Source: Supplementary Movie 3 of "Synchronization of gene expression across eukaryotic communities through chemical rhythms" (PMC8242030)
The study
The authors put two bacterial Mar-type receptors into Saccharomyces cerevisiae (CEN.PK2-1C), IacR (senses auxin, IAA) as an activator and MarR (senses salicylic acid, SA) as a repressor. Together they control a short-lived green reporter, dEGFP. Colonies grow in traps of a microfluidic device while IAA and SA levels are switched periodically.

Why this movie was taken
To compare three versions of the circuit: open loop (OL, no feedback), negative feedback (NFL) and positive feedback (PFL). Three labelled blocks, left to right; each has three rows, presumably three separate traps, with transmitted light (DIC) on the left and fluorescence on the right. Cyan is dEGFP; red is constitutive mCherry, used to mark growing cells. 40x objective, one image every 10 min; printed clock 0 to 27.556 h. No scale bar; the stimulation period for this movie is not clearly stated.

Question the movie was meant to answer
How does reporter fluorescence behave over time in colonies with each circuit, and how do separate colonies and the three circuits compare?

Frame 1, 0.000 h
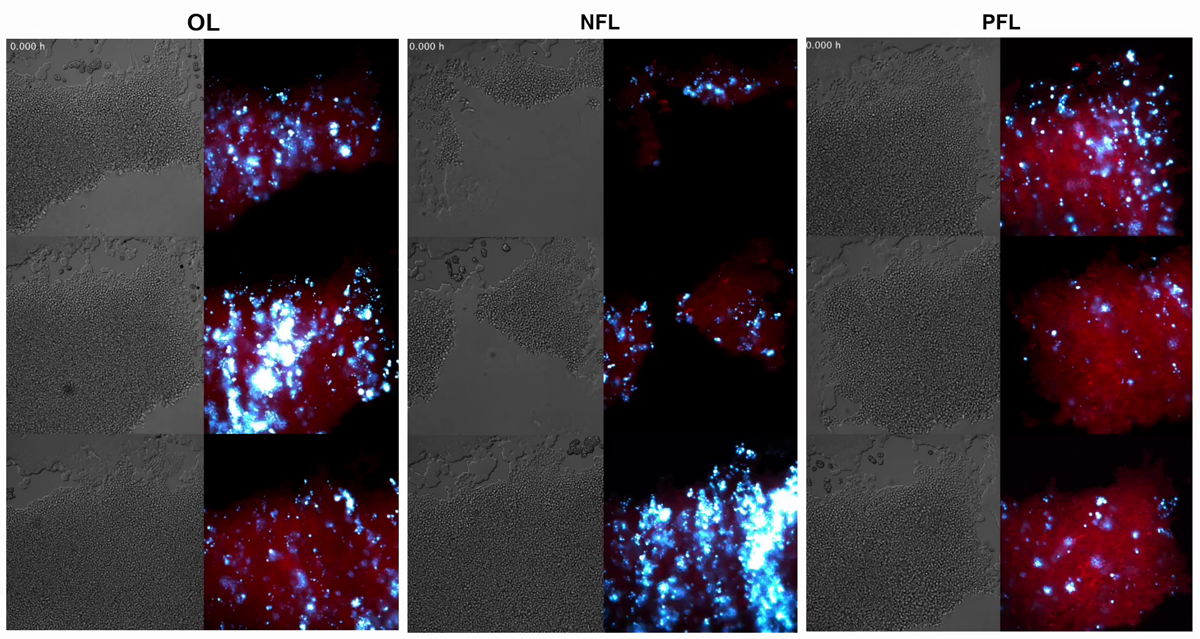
Each trap holds budding yeast carrying two repurposed bacterial receptors: an IacR-based activator that senses auxin and a MarR repressor that senses salicylic acid. Both act on the promoter driving dEGFP. In bacteria, ligand usually loosens MarR-family proteins from DNA, so SA should lift repression, while IAA probably removes the activator. Because dEGFP is degraded quickly, its level should follow recent promoter activity, and cell growth dilutes it further. Constitutive mCherry marks growing cells whether or not the circuit is on. Switching the hormones periodically tests whether cells, and colonies in separate traps, respond together, and whether negative or positive feedback alters that response.

At the start the populations are not in a common state. Within every colony, strongly dEGFP-positive cells and clusters sit among mCherry-positive neighbours with little reporter, so promoter activity differs from cell to cell. Clusters may be related cells that inherited a similar state. Colonies with the same circuit also disagree: the middle OL and bottom NFL traps are very bright, while the lower two PFL colonies are mostly low. This spread within each circuit means the frame cannot yet rank the circuits. Colony size differs too; the upper two NFL traps are only partly filled, leaving room for growth.

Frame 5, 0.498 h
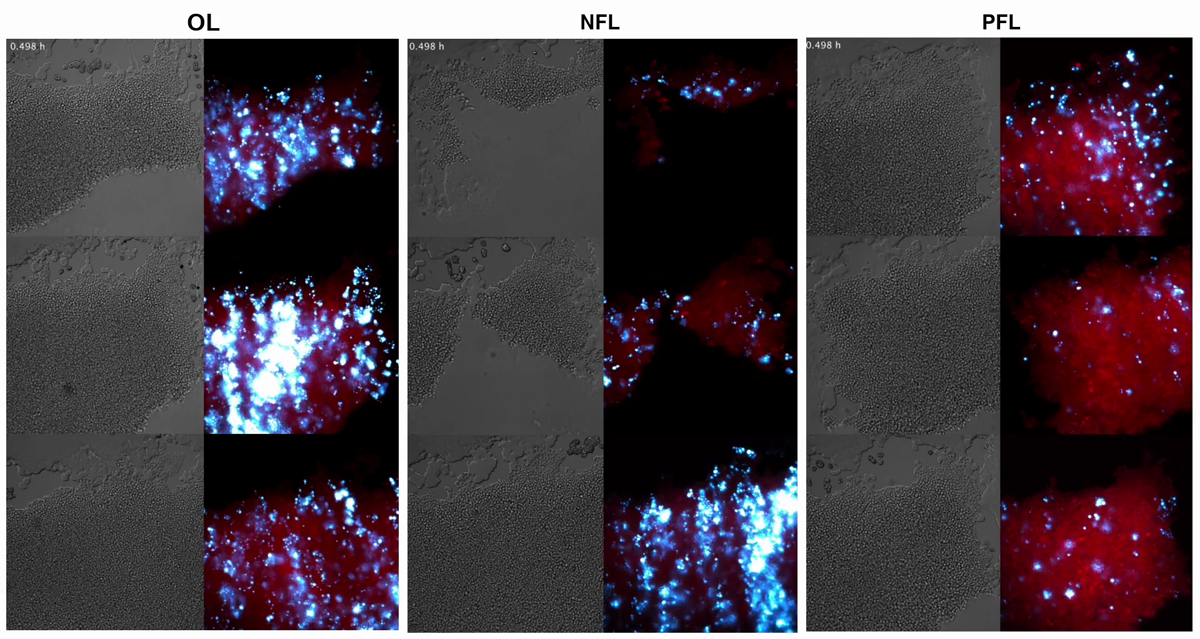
The open-loop cells are switching on. In all three OL traps dEGFP rises within half an hour, roughly doubling in the upper and lower colonies and gaining about half in the middle one, where bright cells are clipped and the true gain is probably larger. Most of it comes after the first ten minutes, as existing clusters brighten and previously dim cells around them become visible. This is too quick for division of already bright cells to explain, and three separate colonies rising together points to a shared input. Probably a hormone switch at or just before time zero turned the promoter on, and synthesis now outpaces dEGFP degradation and dilution. Dark mCherry-positive cells remain between clusters, so the response is uneven.

The NFL and PFL cells do the reverse: dEGFP falls by roughly an eighth to a quarter in all six colonies, as expected if their promoters have eased and the short-lived reporter is being cleared. Circuits with opposite feedback fall together, so feedback sign is not what sets the direction; if these blocks are separate runs, their hormone phase could differ from that of OL. Meanwhile, in the middle NFL trap, the two cell masses close the gap between them, probably pushed by growth.

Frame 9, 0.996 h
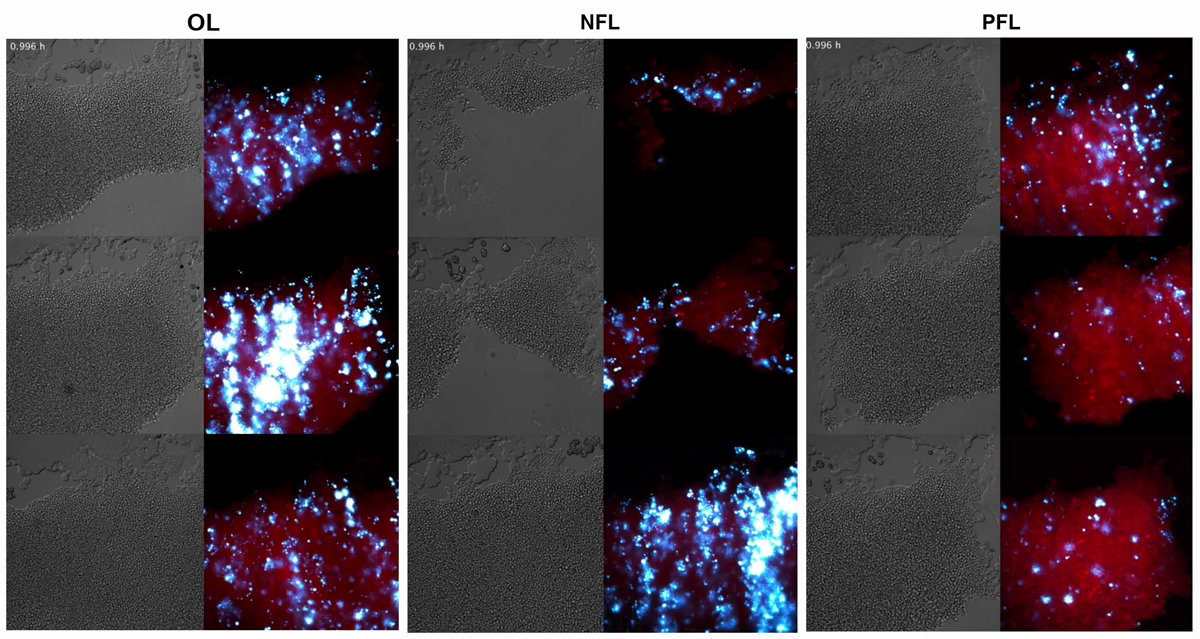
The open-loop cells have passed a peak and are losing reporter. dEGFP tops out near 0.5 to 0.7 h and then falls in all three OL colonies, by about a fifth in the upper, an eighth in the middle and a quarter in the lower over this half hour. Dimmer cells between clusters fade most visibly, while the brightest clusters persist. With a short-lived reporter, a fall this soon means promoter output has dropped and loss by degradation and growth dilution now exceeds synthesis. A brief pulse shared by three traps still fits a change in hormone supply. In the upper OL colony, a bright group at the open margin disappears, probably dislodged, so not all signal loss is regulatory.

The NFL and PFL cells reach their low point at about the same time. By 1.0 h the upper and middle NFL colonies have regained nearly half from their minimum, with more dEGFP-positive cells in the right-hand mass of the middle trap, and the bottom NFL colony has stopped fading. PFL colonies level off or begin to rise slightly. Promoters in these two circuits are probably turning on as the OL ones turn off.

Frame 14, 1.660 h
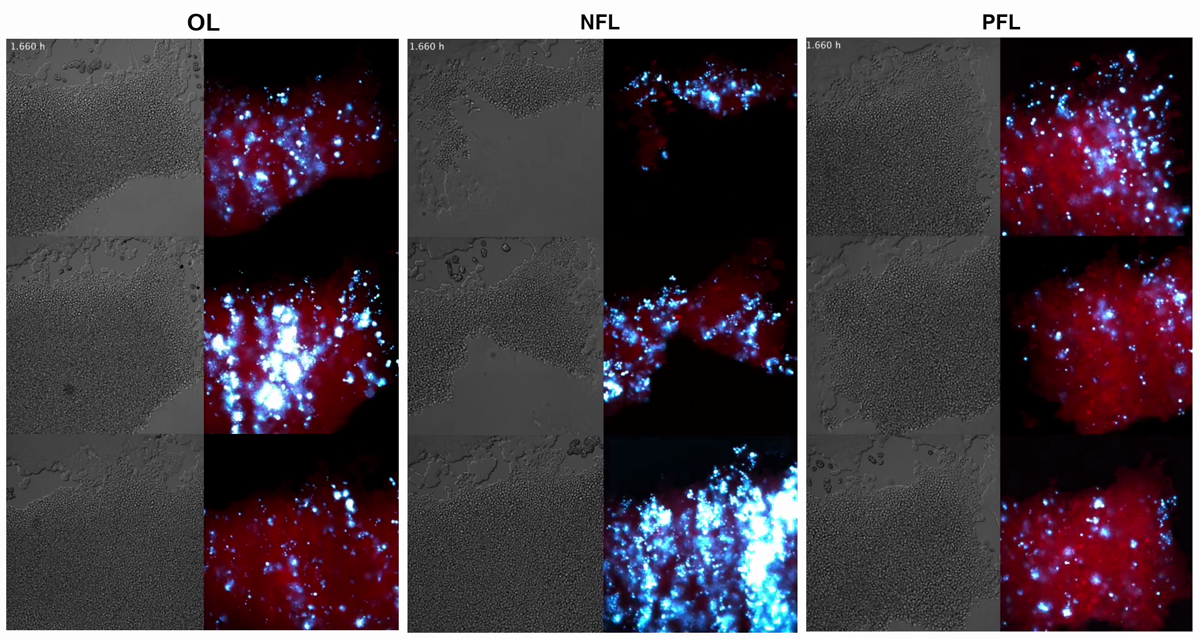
The negative-feedback and positive-feedback cells are now switching on together while the open-loop cells wind down. dEGFP more than doubles in the upper and middle NFL traps and gains over half in the bottom one, most steeply in the middle of the interval and then more slowly. Existing clusters brighten and dimmer neighbours become visible, even in the sparse straggling group of the upper trap, too quickly for division alone. The PFL colonies rise at the same time, doubling in the middle trap and gaining more than half in the other two, though from few positive cells, so most of the colony still looks low. Two circuits with opposite feedback rising in step suggest a shared change in hormone supply, not an effect of feedback sign.

All three OL colonies keep losing dEGFP, by between a quarter and a half, while mCherry-positive cells remain, consistent with reporter degradation and growth dilution outpacing synthesis. OL falling while the others rise could reflect a different hormone phase in that block or a delay in the circuit. Large dark patches in the middle NFL trap show that many cells still do not respond.

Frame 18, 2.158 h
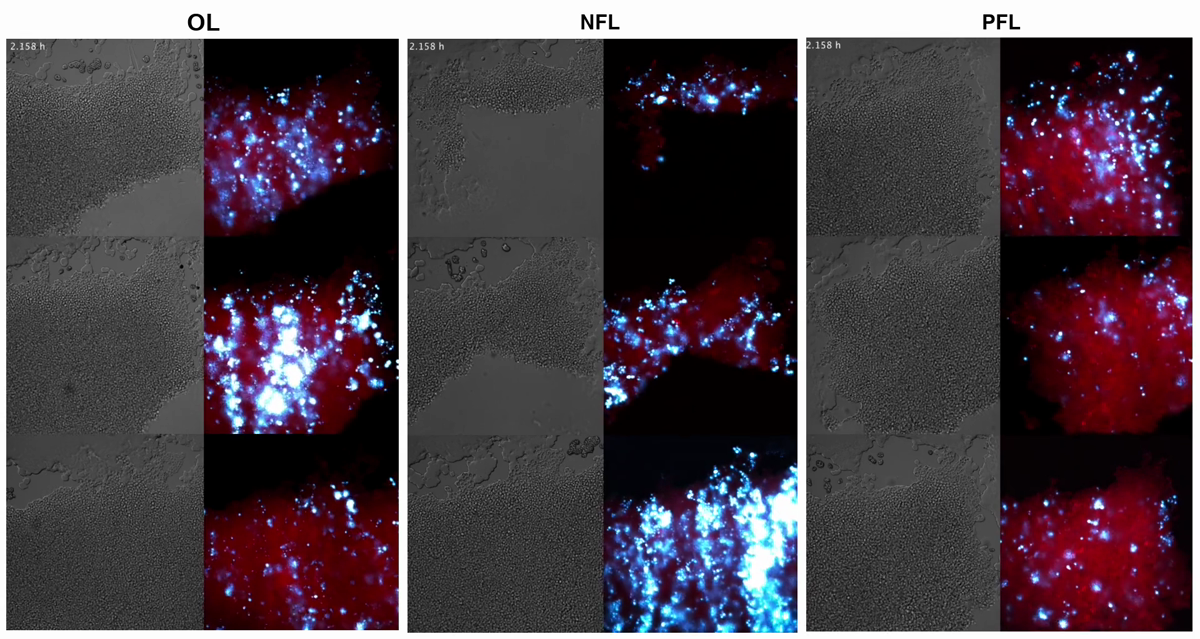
The negative-feedback and positive-feedback colonies have crested: dEGFP peaks near 1.8 h in all six and is slightly lower by 2.2 h. Their synthesis and loss are therefore roughly balanced, and growth is the clearer change in NFL. In the middle NFL trap, the two cell masses merge more broadly: the notch between them fills into a shallow arch, and the positive clusters along it move apart. In the upper trap, the ragged lower edge straightens as cells fill the recesses. Division and mechanical pushing probably drive both changes, and the added cells dilute dEGFP. Clusters stay bright without recruiting many dark neighbours. Negative feedback could explain such a brief rise, but OL and PFL also levelled off soon after rising, so the plateau is not evidence for it.

The OL colonies are leaving their low point. The upper one has regained about half of its minimum signal, with dim cells between clusters reappearing; the middle one has begun to rise, and the lower one has stopped falling. This looks like the start of a second OL pulse, with the upper colony slightly ahead. In PFL the scattered positive cells hold their new level, while most cells remain low.

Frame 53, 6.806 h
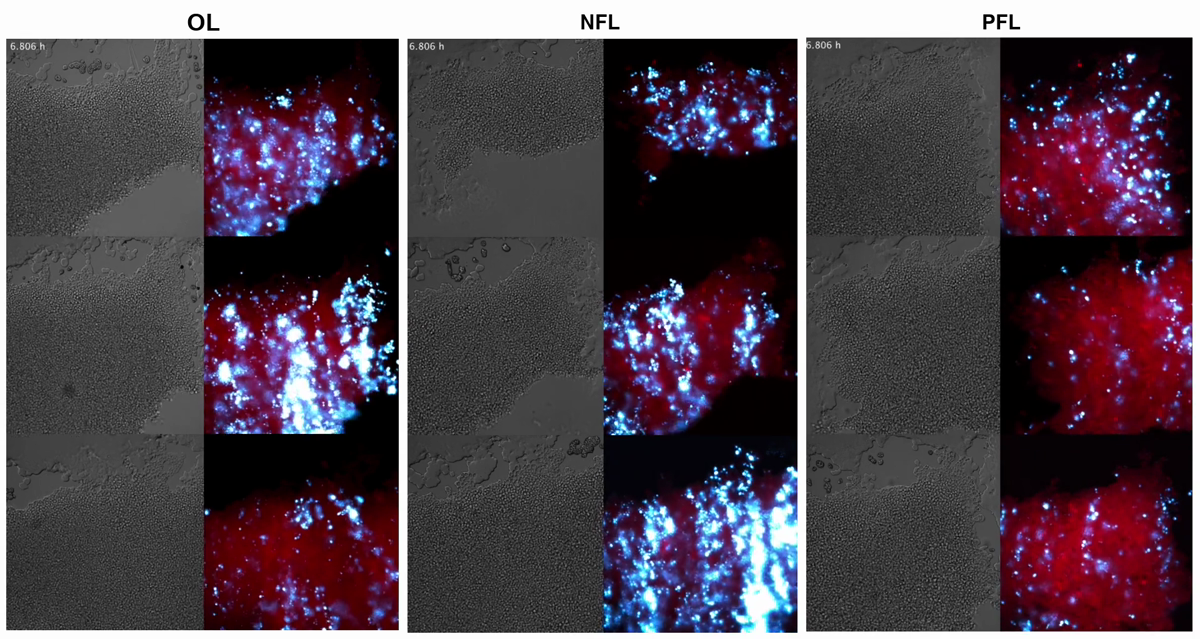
All three circuits now pulse repeatedly. NFL and PFL colonies rise and fall together, peaking near 4.0 and 6.2 h with low points near 3.0 and 5.1 h, while all three OL colonies peak near 2.7, 5.0 and 7.0 h and are low near 4.0 and 6.1 h. Each circuit repeats about every 2.2 h. Recurrent swings shared by separate traps make a periodic hormone input the likely cause. In a closely related circuit auxin inhibits IacR and salicylate inhibits MarR (PMC9711524), so cells probably switch on when salicylic acid is present and auxin is low. Positive and negative feedback give the same timing, so the opposite timing of OL is not explained by feedback sign; a different hormone phase in that block is simpler.

Growth has thickened the upper NFL colony and filled much of the middle trap's open space. There, dEGFP-positive cells flank a reporter-poor, mCherry-positive sector, probably lineages carried along by growth with heritably different responsiveness. In PFL the pulses come from a minority: scattered cells and clusters brighten and dim while most of the colony stays low, and the lower trap forms a short file of positive cells. Positive feedback has neither locked these cells on nor spread the on state.

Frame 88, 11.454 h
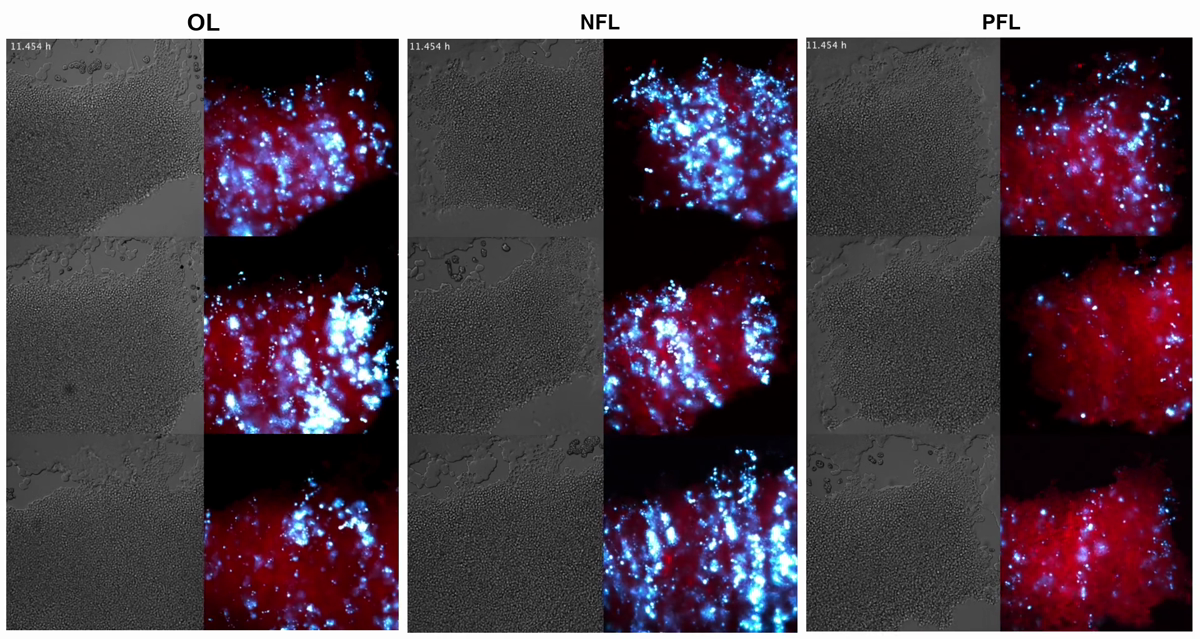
The cells of all three circuits are still cycling their promoters. OL colonies peak near 9.2 and 11.5 h and lose much of their dEGFP near 8.2 and 10.5 h; the middle OL colony follows the same timing, falling by about two fifths. NFL and PFL colonies peak together near 8.5 and 10.7 h. The 2.2 h repeat is unchanged, which supports a periodic hormone input that fast dEGFP turnover lets the reporter follow. PFL cells lose a third to a half of their signal between pulses, so positive feedback does not hold them on once the input turns.

Growth remodels the colonies more lastingly. Cells advance across most of the upper NFL trap. In the middle one the open corner is about as large as before, because its margin advances and then recedes, so growth there is probably offset by cells lost to the flow. Bright, reporter-poor and intermediate sectors stay side by side, as expected if lineages inherit responsiveness. In the bottom NFL colony, solid bright masses thin into files separated by mCherry-positive lanes, perhaps as bright lineages are diluted or pushed out. In the middle PFL colony, even the pulse peaks carry fewer positive cells than before.

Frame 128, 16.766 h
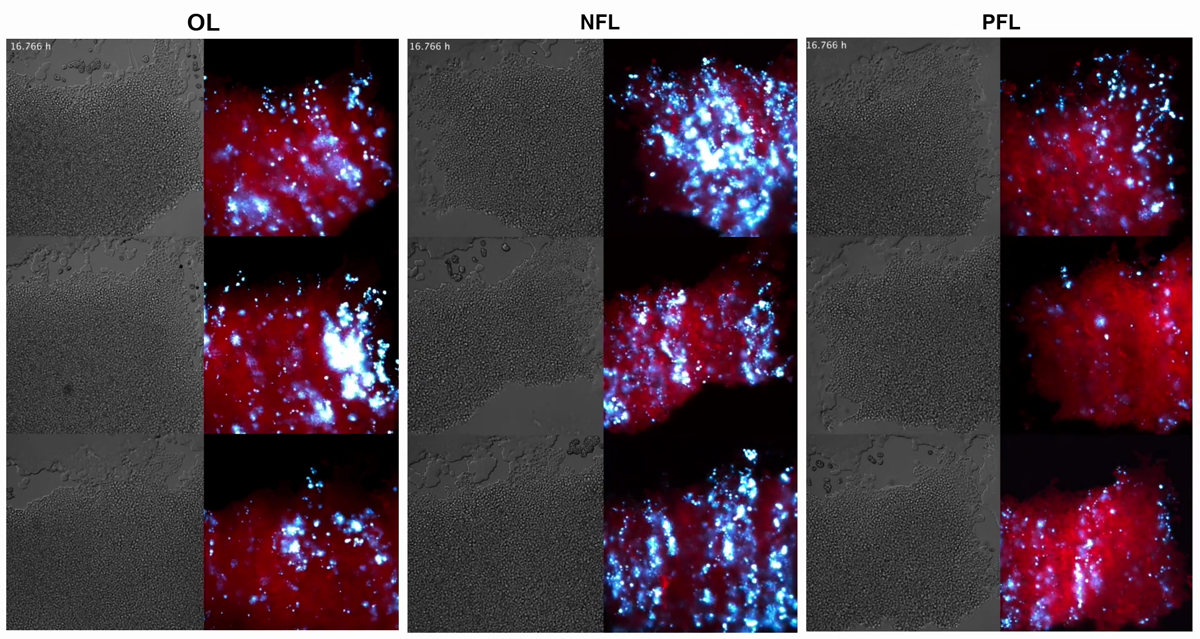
All three circuits keep cycling while their colony make-up shifts. NFL colonies peak near 12.9 and 15.1 h, PFL colonies with them or within about 0.2 h, and OL colonies near 13.6 and 15.9 h, with OL low near 14.8 h. Retained cycling after many hours suggests the promoters still follow their input.

Beneath this, replicate NFL colonies diverge. The upper one grows into the open margin, carrying a broad dEGFP-positive sector with it, whereas the middle one's positive masses break into smaller groups within mCherry-positive cells. Its lower edge also recedes; cells were probably washed out. In the middle OL colony, scattered clusters dwindle while one large bright group persists. Lineage growth and loss probably drive these changes, though cycle phase contributes.

In the lower PFL colony, the short file lengthens and gains positive cells. The file still dims by a third to a half between pulses, so its cells remain responsive to the input; an inherited high responsiveness, or a colony growing thicker and brighter overall, fits better than a latched on state. mCherry there also rises.

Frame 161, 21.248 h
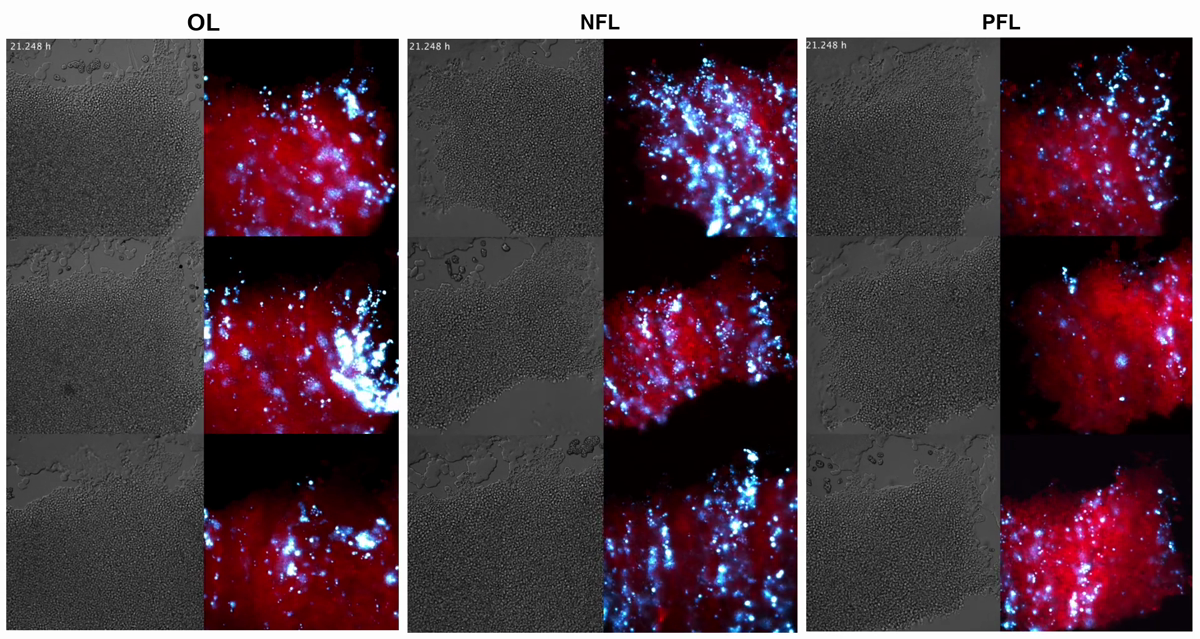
All three circuits still cycle after nearly a day. NFL and PFL dEGFP peaks near 17.4 and 19.6 to 19.8 h and falls by 20.9 h, while OL cells are dimmest near 17.1 and 19.4 h and peak near 18.1 and 20.4 h. The spacing stays at about 2.2 h. Such steady timing suggests cells follow the external hormone clock, though it does not by itself explain why OL runs out of step.

Growth keeps reshaping the populations. Upper OL cells fill nearly all of their open corner, while the middle colony's bright group shifts into a crescent at the margin, probably pushed outward. Upper NFL's broad positive sector opens into strands with more mCherry-positive gaps, partly because its cycle is low.

In the middle PFL colony, positive cells increase along one flank, yet this flank loses nearly half or more of its signal between pulses. The lower colony's file also persists but dims by about a quarter at the low point near 20.9 h, when it looks more broken up. Both groups therefore pulse on top of a raised local level: their cells respond more strongly or in greater number than neighbours, without staying fully on.

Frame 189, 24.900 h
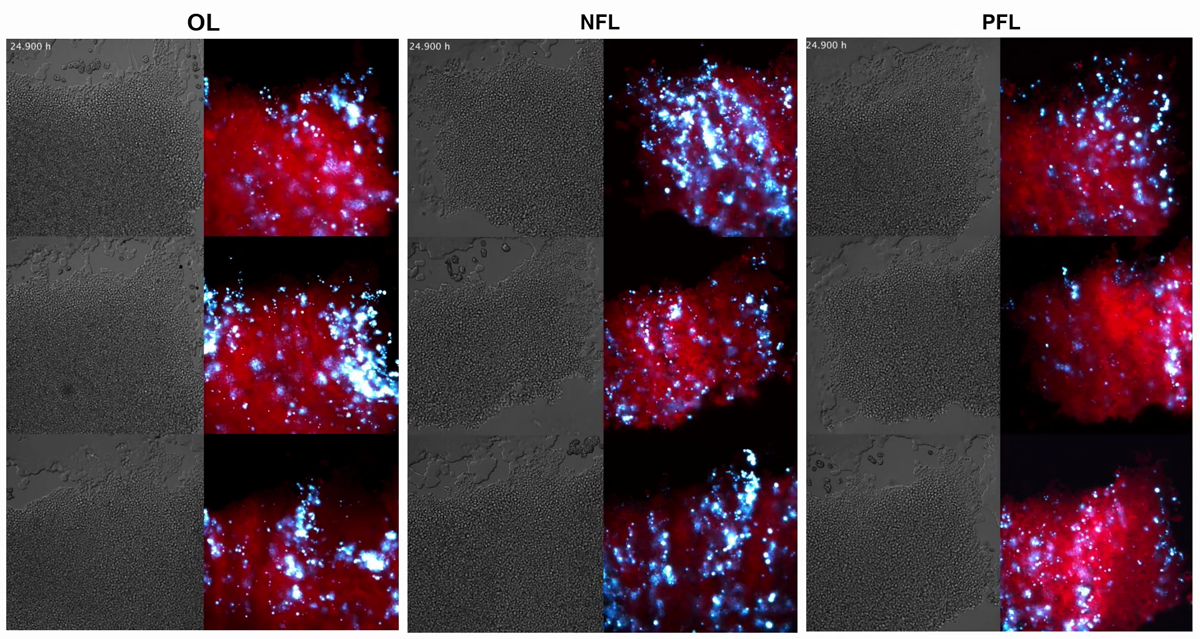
The cells complete two more pulses on schedule. NFL colonies peak near 21.8 and 24.1 h and PFL colonies at the same time or up to 0.3 h later, with low points near 23.2 h; OL cells peak near 22.6 and 24.9 h and are dimmest near 21.7 and 23.9 h. The promoter therefore still follows a regular hormone input. In NFL and OL the rise takes about 1.0 h and the fall about 1.25 h, probably because new synthesis can begin quickly whereas existing dEGFP must be degraded and diluted.

Colony make-up keeps turning over. The middle OL crescent breaks apart while a second positive group expands along the opposite flank. Middle NFL cells grow back into their lower open margin, mostly as reporter-poor, mCherry-positive cells, so lineage expansion is lowering the positive fraction.

In the middle PFL colony, the positive flank persists and brightens but still falls by a third to a half between pulses. For the whole colony the fall is proportionally close to that of NFL, only from a much lower level because most of its cells carry little reporter. Positive feedback has not abolished the response to the input.

